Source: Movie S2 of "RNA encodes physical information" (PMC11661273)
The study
The authors redesign the mRNA of the G1 cyclin CLN3 from the filamentous fungus Ashbya gossypii using only synonymous codon changes, so that the encoded protein is unchanged but the predicted variety of folded RNA shapes (ensemble diversity) is low (L mutants) or high (H mutants). CLN3 mRNA binds the protein Whi3, and together they form biomolecular condensates. The authors test what the redesign does in the test tube and in living cells.

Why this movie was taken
It is one of four live-cell movies, each of a different CLN3 mutant strain. Here one hypha carries L2, a low-diversity design, integrated at the endogenous locus as the only copy of CLN3. The single greyscale channel shows Whi3-tdTomato (561 nm laser); brighter means more Whi3. Black round areas excluded from the signal inside the hypha are nuclei. One image every 10 s for 10 min; clock printed at top left. Scale bar 5 µm.

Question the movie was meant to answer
How is Whi3 distributed in a living hypha with this CLN3 design, and how do its assemblies look and behave over minutes?

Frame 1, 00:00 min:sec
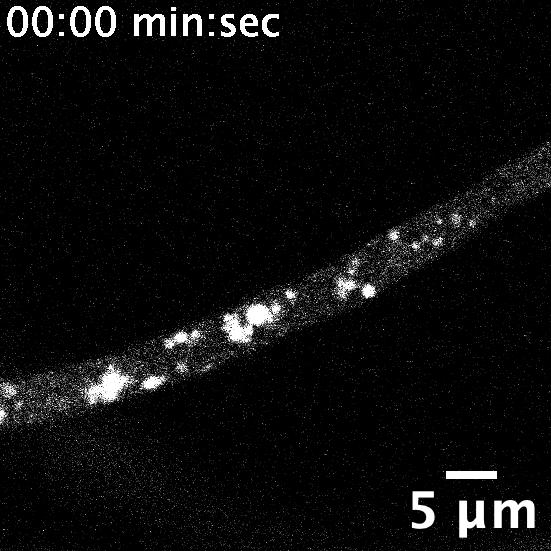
This is a stretch of one Ashbya hypha, a tube of shared cytoplasm holding many nuclei that, in this fungus, divide out of step although no membranes separate them. Earlier work ties that asynchrony to Whi3, an RNA-binding protein with an RNA-recognition domain and a polyglutamine-rich disordered region. Whi3 binds CLN3 mRNA and condenses with it near nuclei, probably keeping G1 cyclin production local; with other transcripts, such as BNI1, it forms assemblies linked to polarity and branching. Here the cell's only CLN3 is L2, which encodes the same cyclin but should fold into a narrower range of RNA shapes, so the test is whether RNA structure alone alters how Whi3 assembles.

At the start, Whi3 is split between a dim cytoplasmic pool and bright assemblies of very uneven size. Dots under a micron lie toward one end, while elsewhere bodies about 2–3 µm across take up much of the roughly 5–6 µm wide tube. One large body is rounded, as a liquid-like droplet would be, but its neighbours are lobed and clustered, suggesting smaller condensates that touch without fully merging, though saturation could hide boundaries. Nuclear outlines are not clear enough to place these assemblies against nuclei. Only Whi3 is labelled, so their CLN3 content is inferred, and one frame cannot show fluidity.

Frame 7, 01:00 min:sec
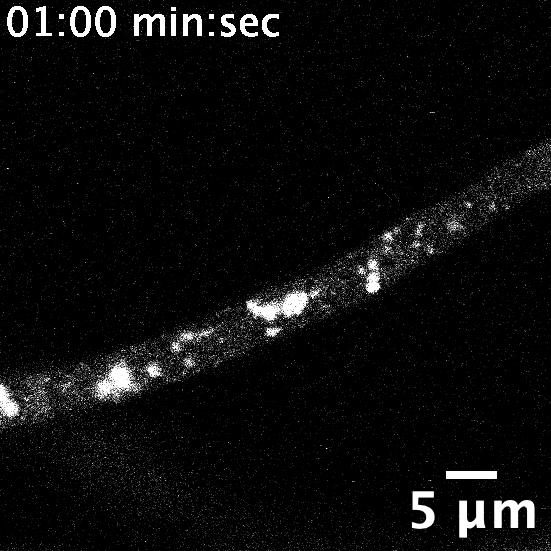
Over this minute the hypha carries its Whi3 assemblies along the cytoplasm and rearranges them, without the large ones coalescing into a single round droplet. The central pair travels about 3–4 µm toward the end with small dots, while the large body behind it and the small cluster ahead each shift only about 1 µm. Uniform flow would move them all alike, so local flow, passing nuclei or cytoskeletal pulling probably contributes.

The central bodies part slightly, then press together again, yet stay lobed with a notch between them. A small piece lies apart from their lower lobe by the end, having detached or lost a link outside the focal plane. The rounded body becomes oval and irregular, so its earlier roundness is weak evidence of a liquid droplet. A wall-side assembly stretches, then becomes compact, and the cluster ahead regroups into a short stack. Deformable but slow-fusing condensates, or smaller units sticking together, could both explain this.

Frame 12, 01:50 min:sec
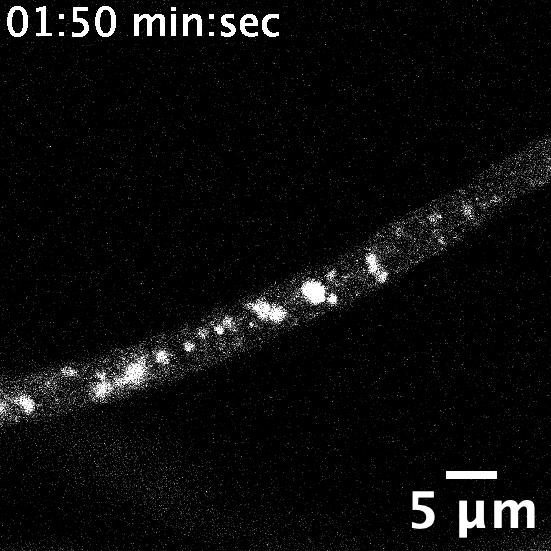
The hypha pulls apart assemblies that had looked joined, so contact between these Whi3 bodies has not meant fusion. The central pair forms one continuous bar at 01:10 but is separate by 01:20. The leading body then moves about 1.5 µm ahead in 30 s while its partner hardly moves, opening a clear gap. That favours reversible adhesion, or a weak bridge that broke, over completed liquid merging, although overlap in depth could also have mimicked the bar.

Once free, the leading body looks rounder while its partner stays two-lobed. Surface tension may be rounding the first, but a focal shift could contribute. The large body behind also stretches along the tube, its forward part advancing about 1–1.5 µm while its rear lags, probably under uneven cytoplasmic drag or cytoskeletal pulling.

Between them, small assemblies shift from two loose rows into roughly single file, perhaps following a cytoskeletal track or squeezing past nuclei, neither of which is visible here. The piece beside the pair is no longer distinct by 01:10; it rejoined or left focus.

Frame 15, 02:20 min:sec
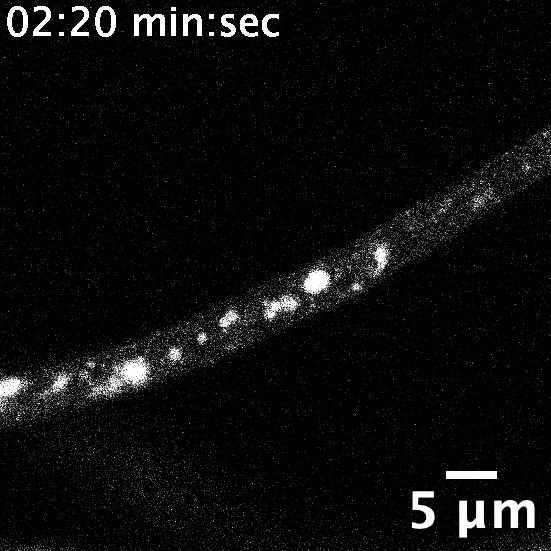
The hypha's Whi3 bodies now deform in different ways side by side, suggesting that they do not share one material state or are not pulled equally. The leading body turns oval for about 20 s, then is round again at 02:20, supporting liquid-like rounding, although tumbling or saturation could contribute. Its former partner swings into line with the tube, thins to a waisted bar about 4.5 µm long by 02:10, then shortens but stays lobed and does not split, as a viscous body or a chain of adhering units might.

The leading body also sheds a small neighbour instead of absorbing it; the other satellite is no longer distinct and may have fused or left focus. Behind the bar, small dots gather into one elongated body, probably by clustering.

Near the rear edge, an assembly probably travels about 4 µm while the adjacent large body barely advances and its front compacts. That contrast again favours local forces over uniform flow.

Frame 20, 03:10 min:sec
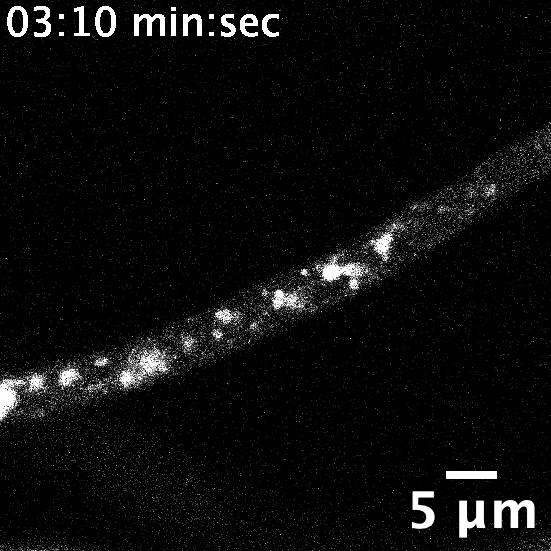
The hypha's most droplet-like Whi3 body loses its round form, so I would withdraw some of the weight I gave to its rounding as evidence of liquid behaviour. It stretches along the tube from 02:40, reaches toward the small neighbour ahead, becomes a bar by 03:00, then ends as a compact core with a fainter, lobed extension. Local pulling on a deformable condensate could do this, as could smaller units shifting within a cluster.

The large body behind changes more. Between 02:30 and 02:40 its bright core gives way to a dimmer, grainy patch about 3–4 µm across, while compact assemblies appear sharp at its rear. It may have loosened into smaller units, but moving out of the focal plane is equally possible, so dissolution is not shown.

The bar between them narrows to a thin waist at 02:50, then bunches up without becoming round. Nearby dots approach without clearly merging. Another large assembly enters from the rear, showing that such bodies extend beyond this stretch.

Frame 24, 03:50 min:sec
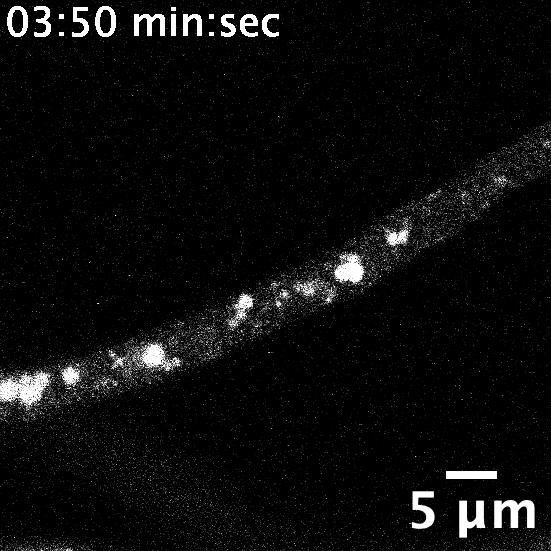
The hypha now gives its best candidate for fusion between Whi3 bodies. The leading body's faint extension gathers into a second bright body by 03:20, joined to the core by a thin bridge. The two press together by 03:40 and form one compact mass about 2.7 µm across by 03:50, with a small body attached as a side lobe. Merging and partial rounding within about 30 s would suit a viscous liquid, but earlier contacts came apart, and saturation could hide a boundary, so tight adhesion remains possible.

The large body behind regains a bright, rounded core, which weakens the idea that it had dissolved: it more likely returned to focus, or its units reclustered. Meanwhile the bar between them fades to a grainy patch, with the same ambiguity.

Two nearby small bodies join across the tube yet remain two-lobed. The large rear assembly advances 2–3 µm and meets a smaller one, forming another lobed cluster. Adhesion thus appears common and complete rounding rare.

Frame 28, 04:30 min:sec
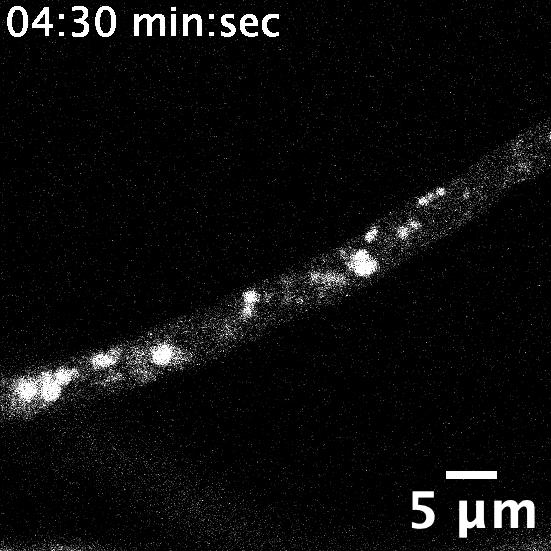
The hypha now partly undoes its best fusion candidate, so I would lower my confidence in complete merging. By 04:00 the compact leading body has an arm reaching forward and toward the wall. The arm gains a bead at its far end by 04:20, and by 04:30 a small Whi3 body lies clear of a rounded core still nearly 3 µm across. Either a poorly mixed lobe was pulled off or a viscous condensate was drawn out and necked; a bridge outside the focal plane could remain.

The rear cluster supports adhesion more directly. As it advances about 2 µm, its almost continuous mass resolves into two rounded bodies and a smaller lobed one, still touching. Saturation or overlap may have hidden these units earlier. The small body ahead travels about 3–4 µm and elongates, while the large round body beyond it moves only about 1 µm.

Near the wall, a faint streak appears by 04:00 and becomes a short row of dots, possibly along a cytoskeletal track or newly in focus.

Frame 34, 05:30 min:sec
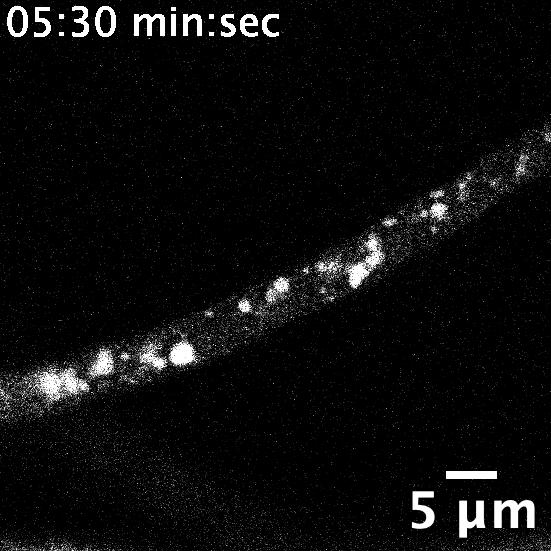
The hypha now holds Whi3 assemblies of contrasting behaviour. The large body that had advanced slowly becomes smoothly round by 05:00 and stays so to 05:30, about 2.4 µm across and drifting only about 2 µm over the minute. This is the most sustained droplet-like shape so far, probably set by surface tension, though saturation could mask lobes. A lobed cluster comes up against its rear without visibly being absorbed.

The leading body does the reverse. It swings close to the small body it had shed at 04:40, but the two are clearly apart again by 04:50, and the shed piece is carried on alone along the wall, about 2 µm ahead by 05:30. That strengthens the case for lasting separation. The leading body then stretches to about 4.5 µm, a lobed chain lying obliquely across most of the tube, while barely advancing. Pulling on a soft condensate or rearrangement of adhering units would fit.

Smaller assemblies ahead move about 4 µm, widening the gap to this slow body, and gather around a compact core. At the rear, a small body detaches, rounds and travels about 4 µm, then turns lobed after meeting grainy material, while the mass it left loses its compact form. Partial focus changes could contribute.

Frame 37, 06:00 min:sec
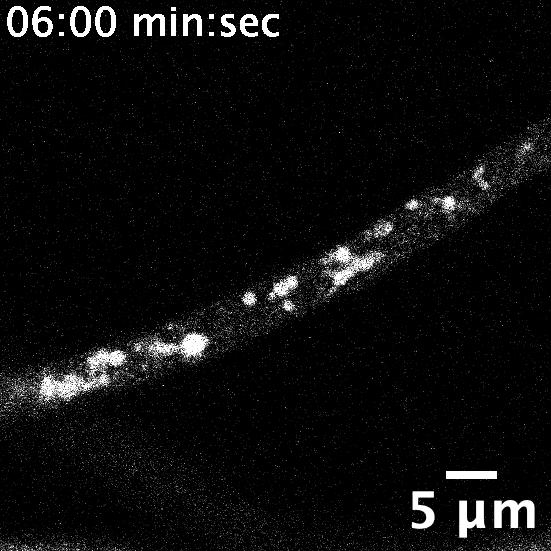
The hypha keeps its roundest Whi3 body intact while touching a lobed cluster, the clearest case yet of lasting contact without full coalescence. The cluster joins the rear of the round body by 05:40, then becomes a tail about 4 µm long by 06:00, while the body stays round and advances only about 1.5 µm. Two liquids of one kind should tend to round up together, so the partners may differ in viscosity, composition or surface properties. A slow merger or overlap in depth remains possible.

The leading chain swings from across the tube to along it and loses its wall-side end by 05:50. Grainy material behind it brightens, meets it, then resolves into a separate compact body by 06:00, by reclustering or refocusing. Rear assemblies similarly form a continuous band by 05:50, then largely part into two lobed rows. Such reversible linking favours sticky, deformable units, probably rearranged by local cytoplasmic forces, since the small round body between these groups nearly stalls.

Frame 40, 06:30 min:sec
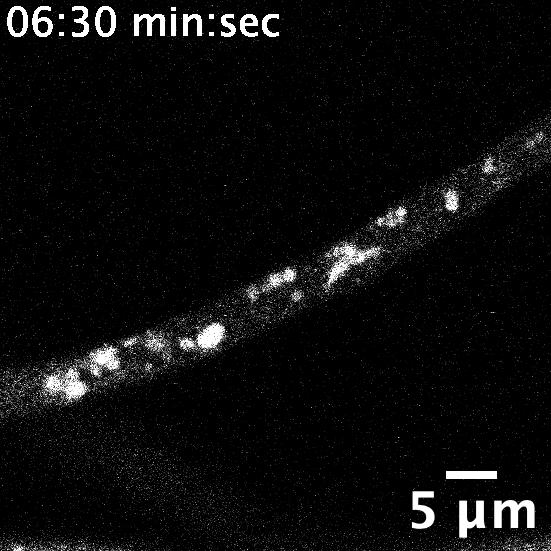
The hypha breaks the contact I called lasting, so I would shorten that claim: the roundest Whi3 body stands clear of its tail by 06:10. The tail then splits, its front part following as a small bead beside the body while the rest stays behind as a grainy patch. The round body advances nearly 2 µm overall and is oval by 06:30, about 3 by 2 µm, showing that it can deform too. Pulling through the bead, tumbling or absorption of a little material could each explain this.

The leading group stays almost in place but rebuilds itself: its chain becomes two rounded units beside the compact body at 06:10, then all link into an arch and finally a branched, tapered form about 6 µm long. Rearward assemblies similarly bunch into a nearly round mass at 06:20, then show three lobes. Forming and losing links within 10–20 s favours reversible adhesion over steady coalescence, although out-of-focus bridges remain possible. The tapered arms suggest local pulling on soft material, but no cytoskeleton is visible to confirm it.

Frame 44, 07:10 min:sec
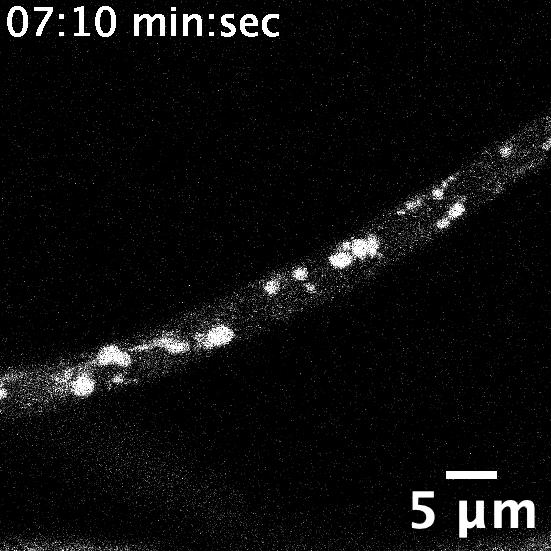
The hypha turns its most stretched Whi3 assembly back into compact bodies, showing that these deformations are reversible. The leading group's forward arm withdraws by 06:40; its rearward arm still spreads as a dimmer bridge then, but draws in by 06:50 to leave only a faint remnant, with a rounded body lying behind a wedge-shaped one. They press together by 07:10 into a cluster about 5 µm long that still shows separate lobes. Released tension followed by surface-tension retraction would fit, as would regrouping of adhering units, so shape recovery need not mean full mixing.

The roundest body, oval at 06:30, is round again at 06:40–06:50, then turns irregular and oval as its former tail catches up and touches it. The tail then stretches a thin strand about 3 µm rearward toward the next assembly, suggesting a sticky bridge or local pulling. In the rear cluster, one lobe becomes a compact sphere while its partners fade to a grainy patch, by loosening, merging or leaving focus. Ahead, a wall-side cluster spreads into a thin file, again consistent with an unseen track.

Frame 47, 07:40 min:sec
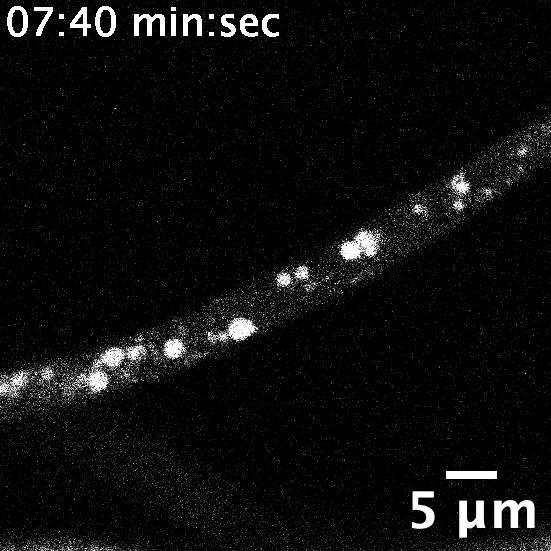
The hypha relaxes its most drawn-out Whi3 assembly into a sphere, the best support so far for liquid-like behaviour. The tail's 3 µm strand fades by 07:20 as the body becomes wedge-shaped. It is still elongated at 07:30, about twice as long as wide, and round by 07:40, about 2 µm across. The strand probably let go or drew back, leaving surface tension to round a viscous condensate within about 20 s, although tumbling or lost focus could also remove the elongation.

The large body ahead advances about 2 µm and is compact again, yet drags a short beaded tail that it does not absorb, so rounding and incomplete merging coexist. Behind, a lobed body resolves into a rounded core and a grainier neighbour, while the rear sphere comes alongside without fusing.

The leading group advances only about 1 µm and, despite 30 s more in contact, keeps its lobes. Farther ahead, the thin file breaks up: its rear half fades to a single dot, while its front half shortens into a compact cluster beside a body that has moved toward it from the far side of the tube. That alignment was therefore brief and only weakly supports a fixed track.

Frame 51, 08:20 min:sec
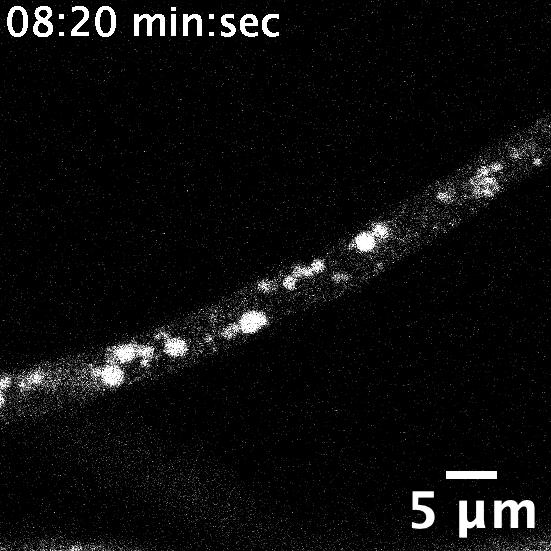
The hypha opens one compact Whi3 assembly into a loose, hollow-looking shell, which may reflect the surface it sits on. The wall-side cluster farthest ahead becomes a grainy ring by 08:00 and an open loop roughly 3 µm across by 08:10, around a dark centre of about 1 µm. It is an irregular patch again by 08:20. Whi3 could be lining part of a nucleus, which excludes it, but a vacuole, a chance loop of small units or a focal change is equally possible without a nuclear marker.

Just behind the leading group, two separate small bodies become linked by 08:00 into an arch that straightens into a beaded chain about 4 µm long and stays unrounded at 08:20, with a dot behind it, again suggesting adhesion over rapid fusion. In the leading group, the front lobes consolidate into one compact body by 08:00, a possible local merger, but it remains notched from the round core and is smaller and dimmer at 08:20.

The round body farther back stays nearly stalled while the rear cluster closes in by about 1.5 µm, so motion remains local.

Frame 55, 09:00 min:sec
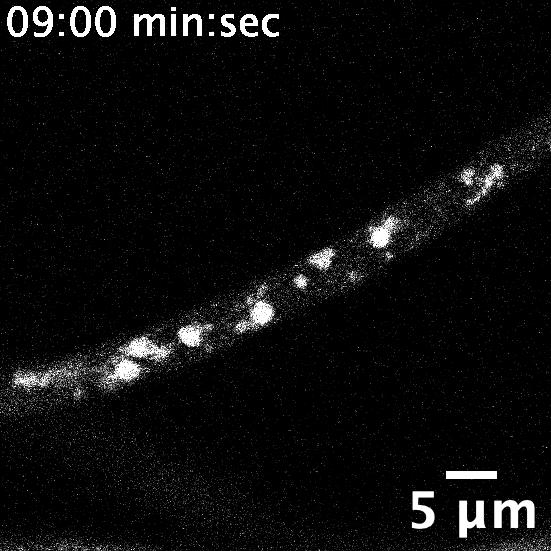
The hypha now moves its larger Whi3 bodies together, so I would restore weight to bulk cytoplasmic drift, which I had played down in favour of local forces. From the rear cluster to the leading core, four of them advance by about 1.2–1.7 µm over 40 s and keep similar spacing. Since the start, the tailed body and the leading group have each travelled about 14–16 µm the same way, roughly 1.6 µm per minute, so slow one-way transport probably underlies the stop-and-go motion. The wall-side cluster farthest ahead makes no net progress here, so the drift is not uniform.

Local rearrangement continues on top of it. The beaded chain loses its rear bead by 08:40, bends, then gathers abruptly into a wedge about 2.5 µm long at 09:00, while the freed bead follows as a round dot. Viscous merging or tighter packing could do this.

The leading core seems to absorb its neighbour at 08:30–08:40, but has a tapered arm again from 08:50, so overlap or incomplete mixing is likelier than lasting fusion. The beaded-tailed body rounds yet keeps its tail as another small assembly contacts it. The far cluster opens into branched strings, with no lasting ring to support a nuclear surface.

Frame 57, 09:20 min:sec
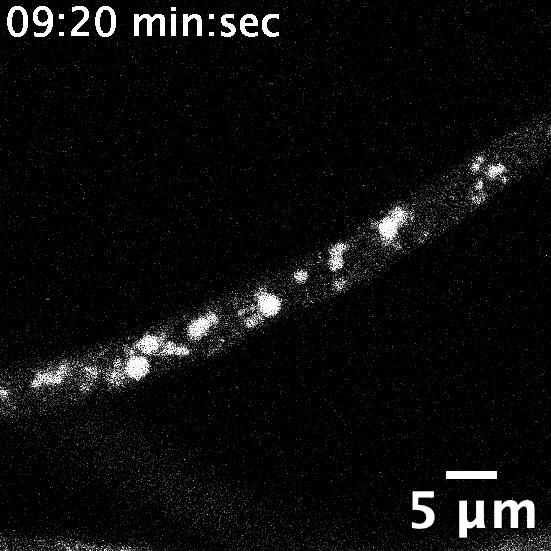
The hypha keeps carrying its larger Whi3 bodies forward together, supporting bulk drift. Four bodies between the rear cluster and leading core move about 1.1–1.3 µm in 20 s, somewhat faster than before. The freed round dot barely advances, and a faint wall-side dot probably slips back about 1 µm, so local drag or flow also varies across the tube.

The compacted wedge is almost round at 09:10, as surface tension would make it, but is a two-lobed bar about 2.6 µm long, lying across the tube, by 09:20. This weakens the viscous-merging explanation for its earlier compaction; adhering units that pack and separate, or lobes rotating into view, fit better. The leading core likewise looks compact, then two-lobed.

In the rear cluster, one body becomes smoothly round, about 2.3 µm across, while its touching neighbour extends a tapered arm. Whi3 assemblies thus still combine droplet-like rounding with sticky, incompletely merged contacts. The far cluster's strings resolve into separate dots, by loosening or leaving focus.

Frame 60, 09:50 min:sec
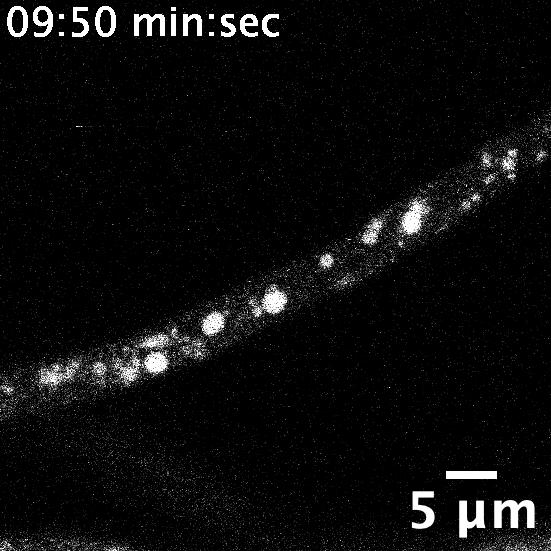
The hypha gives one of its clearest examples of liquid-like relaxation: the two-lobed Whi3 body ahead of the rear cluster gradually draws in its front lobe, going from about twice as long as wide to a compact oval of about 2.5 by 1.9 µm by 09:50. Surface tension pulling a viscous condensate in over about 30 s fits this stepwise change better than sticky units rearranging, though rotation or saturation could hide a lobe. The larger body ahead still keeps small attached pieces unabsorbed.

In the rear cluster, the tapered arm bends toward the wall, then breaks into a grainy patch as its parent flattens and dims, by loosening or leaving focus. The round neighbour stays intact and advances about 2 µm.

Over this half-minute the bodies stop keeping their spacing: the largest round body moves only about 0.7 µm, while the small dot covers 3 µm. The bar advances over 4 µm, closing on the leading core, yet stays elongated. Local flow, drag or pulling must therefore add to any bulk drift.

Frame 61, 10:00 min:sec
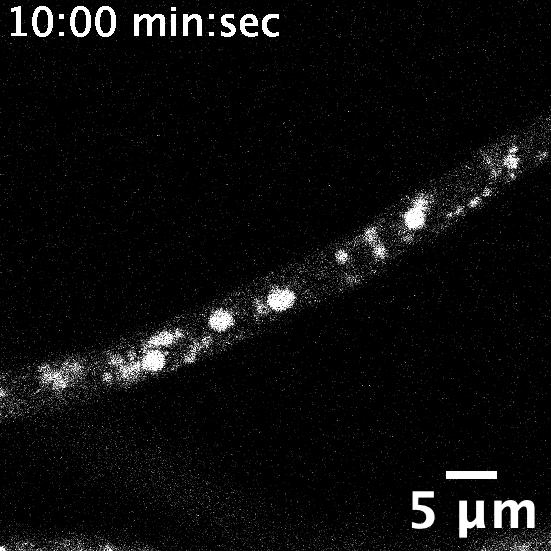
The hypha ends the movie with both Whi3 behaviours still side by side. The recently relaxing body rounds further, to about 2.5 by 2.1 µm, while advancing nearly 1 µm, so its rounding was more than a momentary view and suits a viscous condensate. The bar near the leading core instead separates into two dimmer bodies almost 2 µm apart across the tube, joined at most by a faint bridge, which supports weakly adhering units that never fully merged.

The largest round body becomes oval, about 2.7 by 2.1 µm, as the bump on its side disappears. It may have absorbed it, but rotation is possible, and another small piece remains at its rear. The rear sphere hardly moves as its flattened neighbour slides past. Yet the local unevenness has averaged out: that oval body, the leading group and the far cluster have each moved about 17 µm in ten minutes and are spaced almost as at the start, as shared bulk cytoplasmic flow would leave them.

Farther ahead, dots again form a wall-side file about 4 µm long, restoring some support for an unseen track. Whether L2's RNA structure causes this slow, incomplete coalescence requires comparison with the other strains.

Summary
Ashbya hyphae are tubes of shared cytoplasm with many nuclei. Earlier work shows that Whi3 binds CLN3 mRNA and condenses with it, probably keeping G1 cyclin production local. In this L2 hypha, Whi3 stays split between a dim cytoplasmic pool and assemblies ranging from submicron dots to bodies 2–3 µm across. From 00:00 many of these are lobed clusters that touch, deform and separate, as when joined bodies part at 01:20. The best fusion candidate, compact at 03:50, has shed a small piece by 04:30, which stays separate from 04:50. A smoothly round body appears by 05:00, touches a cluster by 05:40 and is free again by 06:10. Elongated assemblies relax towards spheres by 07:40 and between 09:20 and 10:00, as viscous condensates would. Throughout, bodies are carried one way along the tube at about 1.7 µm per minute; they start, stall and rearrange unevenly over tens of seconds, yet the main bodies end with nearly their original spacing. At 10:00 several rounded bodies coexist with grainy clusters, so net coalescence into one large droplet never occurs.

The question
The movie answers it partly. Whi3's distribution is clear at the scale of the hypha: a diffuse pool plus many unevenly sized assemblies along the tube (00:00, 03:10, 10:00). Their behaviour is mixed. Prolonged contact without full merging (06:00, 07:10) and separation (01:20, 04:50, 06:10, 10:00) suggest adhesion or slow fusion, while rounding (05:00–05:30, 07:40, 10:00) suggests viscous liquid. Saturation, overlap and focus changes limit any claim of fusion, fission or dissolution. Nuclei cannot be placed reliably, so association with them remains open, as does CLN3 content. In the companion movies, the other low-diversity strain (L1) also shows discrete bright bodies, whereas both high-diversity strains show mostly fine, granular Whi3 around dark nuclei. That fits an effect of RNA structure, but with one field per strain, no wild type here and display settings that may differ, it does not prove one.

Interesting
First, round bodies and lobed clusters persist side by side, even in contact (06:00, 10:00). They may differ in RNA content, age or viscosity. In the test tube, RNA in Whi3 condensates is nearly immobile, and Whi3 condensates holding different RNAs can stay unmixed (PMC10667521), which could slow merging here too. I am fairly sure of the coexistence, unsure of the cause. FRAP on each class, with smFISH for CLN3 and other Whi3 targets, would test it.

Second, three well-separated assemblies each travel about 17 µm in ten minutes in the same direction. Bulk flow toward a growing tip is a likely driver: a tip in the L1 movie extends at about 1.9 µm per minute with its assemblies following, and tipward cytoplasmic flow is known in another fungus (PMC12069525). No tip is in view here, so this is a guess. Imaging inert particles, nuclei and the tip together, then depolymerising actin or microtubules, would separate flow from active pulling.

Third, small dots line up near the wall at 04:30, 07:10 and 10:00. They may follow a cytoskeletal track, but the 07:10 file breaks up by 07:40 and chance alignment is possible, so confidence is low. Faster imaging with labelled actin or microtubules would show whether dots travel along filaments.

